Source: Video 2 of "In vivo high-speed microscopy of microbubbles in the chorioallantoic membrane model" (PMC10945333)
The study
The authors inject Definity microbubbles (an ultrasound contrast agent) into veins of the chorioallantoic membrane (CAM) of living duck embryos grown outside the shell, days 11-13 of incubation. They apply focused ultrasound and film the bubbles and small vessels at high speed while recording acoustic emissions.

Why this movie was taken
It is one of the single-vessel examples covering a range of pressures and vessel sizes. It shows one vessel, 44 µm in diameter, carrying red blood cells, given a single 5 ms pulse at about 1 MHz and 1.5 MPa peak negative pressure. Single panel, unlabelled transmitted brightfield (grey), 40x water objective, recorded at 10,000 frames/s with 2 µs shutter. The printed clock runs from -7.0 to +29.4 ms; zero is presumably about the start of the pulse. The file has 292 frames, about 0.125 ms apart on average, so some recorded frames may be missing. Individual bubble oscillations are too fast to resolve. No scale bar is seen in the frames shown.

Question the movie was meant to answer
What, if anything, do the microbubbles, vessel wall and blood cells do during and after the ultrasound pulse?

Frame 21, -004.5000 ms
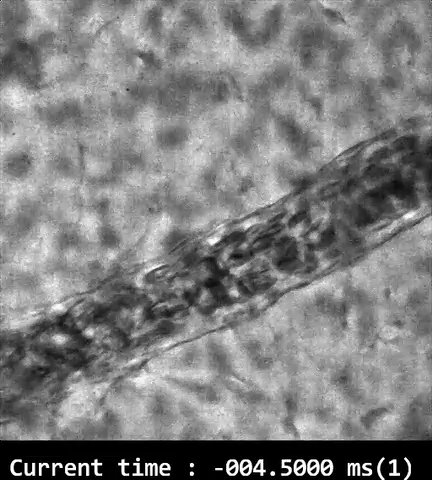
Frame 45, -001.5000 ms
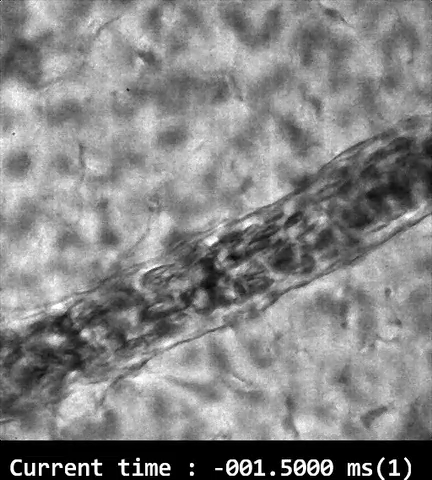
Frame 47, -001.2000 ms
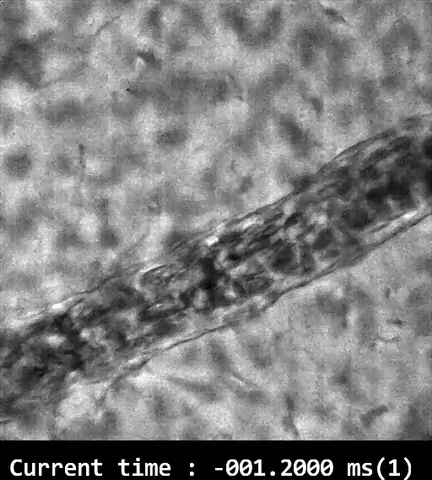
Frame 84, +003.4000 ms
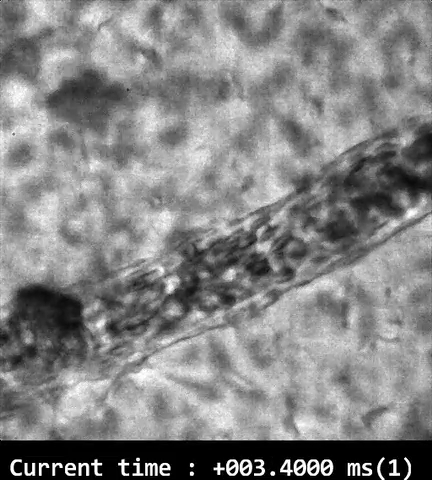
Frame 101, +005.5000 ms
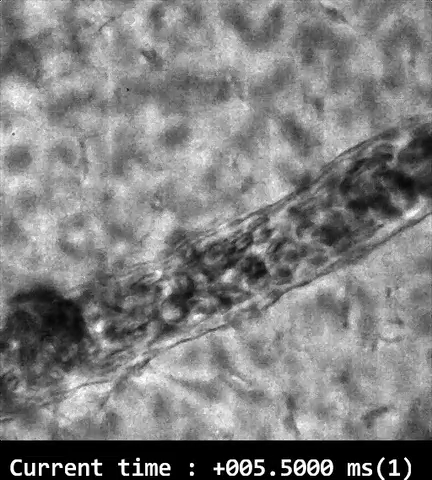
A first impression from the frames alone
The expelled cloud becomes compact and speeds up as it travels. Seen: the haze beside the upper wall is diffuse near +1.3 ms, gains a dense core by +2.3 ms, and is a compact, detached, lobed body by +3.4 ms. Its speed rises from about 40 to above 100 mm/s. Established: insonified bubbles attract one another and are pushed by radiation force. Inference: coalescence could raise the driving force relative to drag. Alternatively, the cloud may break from resistant tissue into the thin fluid above or below the membrane, where drag is much lower. The second reading would mean that it does not tunnel through tissue over its whole visible path.

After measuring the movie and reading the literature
Expelled bubble cloud stalls, then races across tissue
In one movie, a dark bubble cloud driven out of a small vessel by ultrasound lingers beside the wall for about 2 ms, then crosses the membrane at increasing speed while the tissue pattern along its visible path is disturbed; why it speeds up is not known.

The cause of the speeding is untested: the beam axis, a side view and this event's acoustic record are not in the files. What follows is one cloud in one movie, with one clear counterpart among six tracks in one of five other movies.

The ultrasound pulse breaches the upper wall of a 44 um vessel and a dark cloud escapes. Haze appears outside the wall within 0.4 ms but makes little net progress until about +2.4 ms. A core that forms at frames 70-75, above a dark stalk from the vessel, then separates and crosses the membrane. It may be a second ejection; continuity with the first haze is not shown. Its speed rises from about 100 to 190-220 px/ms, roughly 45 to 100 mm/s by my scale estimate. Acceleration beats constant speed over the whole path, also with evenly spaced frames, but after launch alone it is only suggestive with even spacing.

Compactness is half right. Radius falls by about a fifth and area by about 40%, but mean darkness shows no lasting rise and integrated darkness halves. One measure shows a brief darkening at frames 79-84. Coalescence is thus unsupported but not excluded.

Tissue pattern is disturbed in all five bands of the path as the cloud comes through, while the pattern beside it holds, and recovery is partial. That speaks against free travel in thin fluid. Tunnelling and gliding on a membrane face cannot be separated in one focal plane. At frame 87 the cloud is gone; exit, collapse and defocus are all possible.

In S15 one cluster stalls by its vessel, then shrinks and speeds from 32 to 450 mm/s before slowing to 329. Four of six tracks do not speed up steadily. Five of six move outward from one fitted origin; including the sixth weakens this to p 0.04. The Methods describe bubbles being pushed to a circle set by the main lobe; the Discussion weighs mainly downward force. A sideways beam force is therefore a lead, at about 20%.

Fig. 2B shows this cloud, and the text reports persistence at the wall, exit and travel. I found no speed, shrinkage or tissue track in what I read; Figs 1 and 3-6 were not viewed. Driven bubbles deforming gel are known (PMC7605868). New is a measured stall, speeding and tissue track for one escaped cloud in a living membrane: a new case of a known kind.

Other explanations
1. Coalescence raises drive relative to drag (first reader). For: contraction while speeding; brief darkening f79-84 on one measure; S15 cluster e mean density 0.83 at f90 as it shrinks, but 0.61 next frame. Against: no lasting rise in mean density, integrated density halves. Optical density is not gas volume, so not excluded. About 15-20%.

2. Break-out into thin fluid (first reader). For: launch after a stall. Against: tissue pattern disturbed in 5 of 5 bands with partial recovery. The changed pattern may lie in another layer, and a bubble sliding on a membrane face could drag it. Pure free-fluid travel about 10%; gliding on a tissue-fluid or tissue-mylar face about 25%.

3. Release from wall or tissue. A dark stalk to the in-vessel mass (f70-74) is gone by about f77. Explains launch, not continued speeding, which is itself weaker after f78. About 30%, compatible with the main reading.

4. Different object. f74-86 is continuous in place and size. Continuity from the first haze (f59-67) to the core of f70-75 is not shown; a second ejection is about 25%. If so, the 2 ms stall is partly the time between two ejections.

5. Clock artefact. Against: the whole-path fit survives even spacing.

6. Axial radiation force alone. Against: the beam is co-axial with the objective, so it pushes along the view; redirection by a membrane below, raised by the authors, remains open.

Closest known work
Nearest opened: PMC10945333 (source; main sections and Fig. 2): same cloud, with persistence at the wall, exit and travel reported. Left as new: its speed curve, shrinkage, and the partly recovering tissue track.

PMC7605868 (opened, passages): single bubbles at 1 MHz, 0.6-1.0 MPa reversibly deform soft gel walls; large ones may run rapidly along the wall instead of penetrating; cites tunnelling into fibrin clots (Acconcia 2013) and agarose above 1.2 MPa (Caskey 2009), neither opened. Same: driven bubbles deform or enter soft matter. Differs: gel, single bubbles, pushed along the beam; here sideways in living membrane.

PMC6863384 (abstract only): jetting and sudden intermittent translation at 200 kHz, directed by pressure gradients, in a 500 um capillary.

PMC13264341 (abstract only): clustering and coalescence in a microchannel at 1.125 MHz.

PMC13756070 (abstract only): simulated cluster translation in viscoelastic tissue.

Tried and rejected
Drift and duplicates: none. Clock unevenness: whole-path acceleration survives; after f78 with even spacing it does not clearly (83 +/- 49). Optical density against the pre-pulse image alone is contaminated by displaced background, so re-measured with a mask dark against both pre-pulse and post-passage images; the first measure shows a brief rise f79-84, reported above. Lasting densification: not found. Displacement vectors are unreliable inside the path, so correlation is used. Wall-width profile unclear; scale from the figure bar; an 44 um wall-to-wall estimate by eye would give about 0.45-0.5 um/px, so speeds carry about 10% scale error. S14 automatic event search was noise. Leave-one-out and no-selection tests of the S15 origin were not run, beyond including the sixth bubble (p 0.04). First script and first tracking print failed.

